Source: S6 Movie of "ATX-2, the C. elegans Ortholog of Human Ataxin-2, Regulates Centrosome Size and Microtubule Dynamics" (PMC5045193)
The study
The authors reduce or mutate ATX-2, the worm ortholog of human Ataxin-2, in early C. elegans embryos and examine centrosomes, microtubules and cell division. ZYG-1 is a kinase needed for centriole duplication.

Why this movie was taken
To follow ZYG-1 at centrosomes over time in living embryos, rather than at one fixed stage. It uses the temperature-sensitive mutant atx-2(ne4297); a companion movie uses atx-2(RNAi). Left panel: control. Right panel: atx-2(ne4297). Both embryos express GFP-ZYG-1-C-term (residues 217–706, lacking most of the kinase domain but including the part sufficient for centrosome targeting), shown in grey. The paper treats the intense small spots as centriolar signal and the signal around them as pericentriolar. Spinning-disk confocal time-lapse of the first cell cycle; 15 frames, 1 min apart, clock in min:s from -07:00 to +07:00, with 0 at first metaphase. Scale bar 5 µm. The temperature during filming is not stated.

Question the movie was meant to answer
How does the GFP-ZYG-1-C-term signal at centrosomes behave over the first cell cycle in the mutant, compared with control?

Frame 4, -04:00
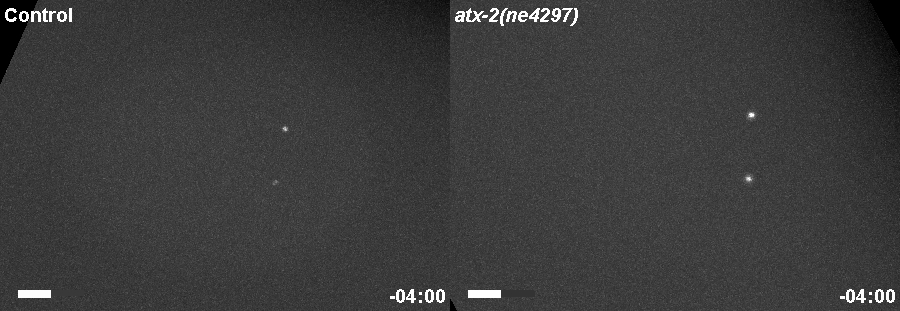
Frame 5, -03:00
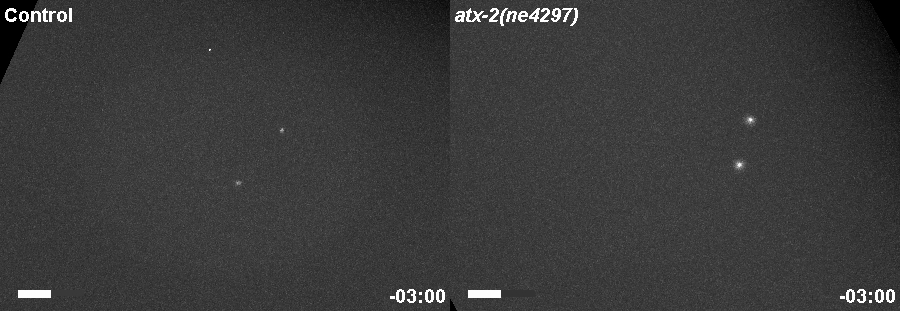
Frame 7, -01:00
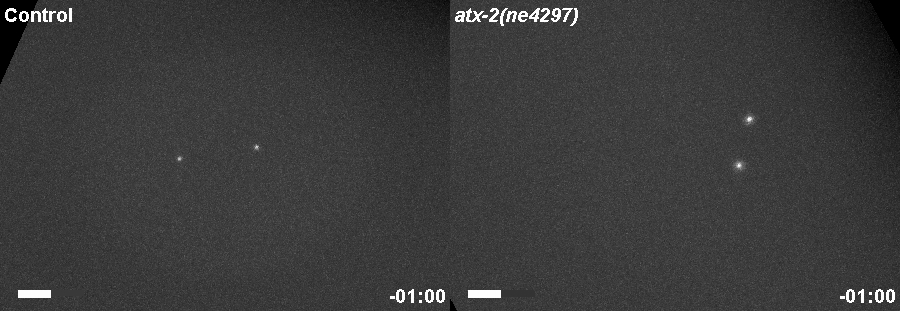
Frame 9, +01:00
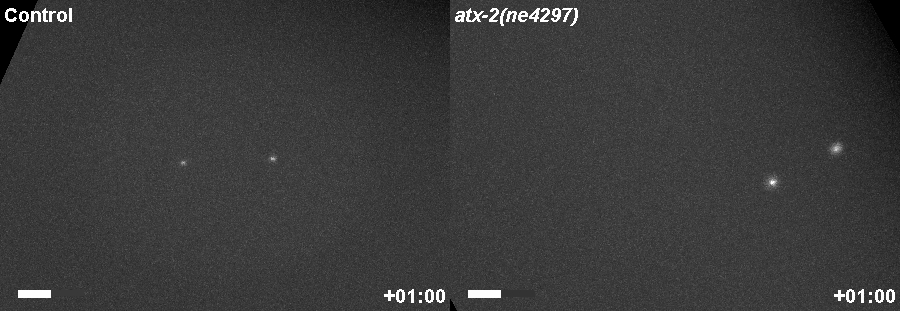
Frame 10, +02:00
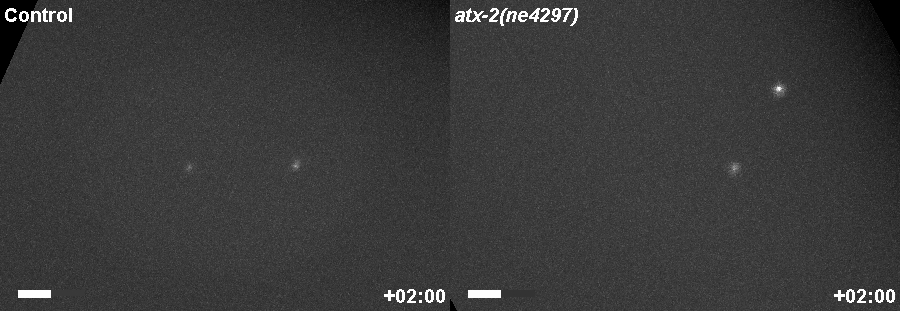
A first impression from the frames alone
Mutant centrosomes hold a second, pericentriolar pool of GFP-ZYG-1-C-term that appears and vanishes with mitosis, while the centriolar pool persists. Seen: soft surrounds at both mutant centrosomes become clear halos by -03:00, are broadest around +01:00 to +03:00, and are essentially gone by +05:00. Intense centriolar foci remain. The control shows only a faint surround near +02:00. Known: PCM grows to a mitotic maximum and is then disassembled. Inference: the fragment has two docked pools with different release rules. Loss of ATX-2 enlarges a normally minor PCM-bound pool without blocking its removal at mitotic exit. Defocus alone is unlikely because sharp cores sit inside the halos.

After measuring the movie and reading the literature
ZYG-1 fragment halo comes and goes with mitosis
In one worm embryo lacking working ATX-2, a fluorescent piece of the centriole kinase ZYG-1 also fills a cloud around the centrioles that grows until just after metaphase and then fades while the bright centriole dots remain; the source paper already plots the growing half of this.

What could not be tested comes first: no PCM marker was filmed with the ZYG-1 fragment, there is one mutant embryo, and no movie besides this one runs past +03 min with this marker. Cause and mechanism are therefore inferred.

Centrioles sit inside pericentriolar material (PCM) that swells as the embryo approaches mitosis and is dismantled as it divides. The first reader saw the ZYG-1 fragment in both places, with only the cloud going away.

The pixels support that description. At 2 of 2 mutant centrosomes the light around the core climbs to 24-26 units just after metaphase and falls to 2-3 by +07. Glare is unlikely: among equally bright cores, all 10 halos from -03 to +03 exceed 14, and all 5 from +05 on are at or below 6.2. The fall is free of a focus change at one centrosome; the other dims and recovers while its halo fades.

The control has the cloud too, weaker. Both control centrosomes average higher at +01 to +03 than early on, but only one clearly declines afterwards. At +02 the cloud holds about a third of the signal in both genotypes. Loss of ATX-2 thus gives more of both pools, and a selective enlargement is not supported.

In the atx-2(RNAi) movie the cloud grows at 2 of 2 centrosomes, with no later frames. Gamma-tubulin in another strain is largely gone by +05 in both genotypes, fitting PCM loss. The match is not exact: in the atx-2 embryo gamma-tubulin is near its plateau from -05, while the ZYG-1 cloud keeps growing to about +02. Different embryos and strains could explain that, or the fragment may join PCM later.

The best account remains that the fragment rides on PCM and leaves with it, about 80% likely. Cloud width is in the PCM range, and PCM proteins are raised at atx-2 centrosomes. Endogenous ZYG-1 is reported only at centrioles, and the fragment is expressed from a pie-1 transgene, so the cloud may say little about native ZYG-1.

The source paper names this signal, assigns it to PCM, shows it in control and knockdown insets, and plots its climb to +2 min beside a roughly flat centriolar curve. A study with the same fragment measures the same pools. What is left is the fading after +2, seen here in one mutant embryo and expected from published PCM disassembly. The observation is real and ordinary.

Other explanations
1. Glare or saturation from bright cores, about 5%. For: cores clip, and the authors note atx-2 centrosomes often lie in different planes. Against: the brightness-matched test. Focus probably contributes to the lower mutant centrosome at +02 to +04.
2. PCM association that is an artefact of transgene expression of a fragment, compatible with the best explanation; cannot be excluded.
3. A separate docking site restrained by ATX-2 with its own release rule, about 10%. For: the ZYG-1 halo keeps growing after gamma-tubulin has levelled in S1 atx-2, and the mutant halo is clear from -03 when the control is near noise. Against: similar share at +02 in control; PCM proteins themselves raised; different embryos.
4. Unresolved separating centriole pair, under 5%. Against: a two-core fit still needs a halo at +03 (fit cost falls by 140); resolved pairs at +07 lack one.
5. Cell-cycle timing shift, contributory only: could advance halo growth relative to metaphase, but peak mutant values still exceed peak control values (26.0 and 24.4 against 8.1 and 5.4).

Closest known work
Nearest: PMC5045193 (source, opened): same fragment, same two pools, growth and elevation; left over is the fading after +2 min.
PMC5278433 (opened in passages; CK2, same fragment): separate centriole, PCM and cytoplasm curves through the first cycle, PCM signal 1.5-fold up after kin-3 depletion; different regulator, recorded to centriole separation at anaphase; later loss not described in passages read.
PMC5829501 (opened in passages): GFP::SPD-5 PCM peaks about 275 s after NEBD (anaphase) then goes undetectable by 500-600 s; different protein, similar cycle.
PMC6684319 (opened in passages): PCM proteins leave in two steps; ZYG-1 is not among those listed.
PMC5289615 (opened in passages): PP1 limits ZYG-1 levels; no pericentriolar fragment pool in passages read.
Peters 2010 (strain source) and Shimanovskaya 2014 were not found and not read.

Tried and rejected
Withdrawn from my first draft: that the control clearly falls too (only 1 of 2 centrosomes). Core-plus-halo fits hit their bounds in the control and once the halo is gone, so the annulus was used. Core ratios between panels are unreliable because of clipping and focus (control core sum 1100-3320). Core-halo correlation is -0.72 at the upper mutant centrosome and near zero at the lower, but core means are clipped and the core mask shifts, so it is only weak evidence against glare. S1 peak-picking sometimes took the polar body or one centrosome twice, so only coarse timing is used. Selective enlargement was rejected on halo share at +02.

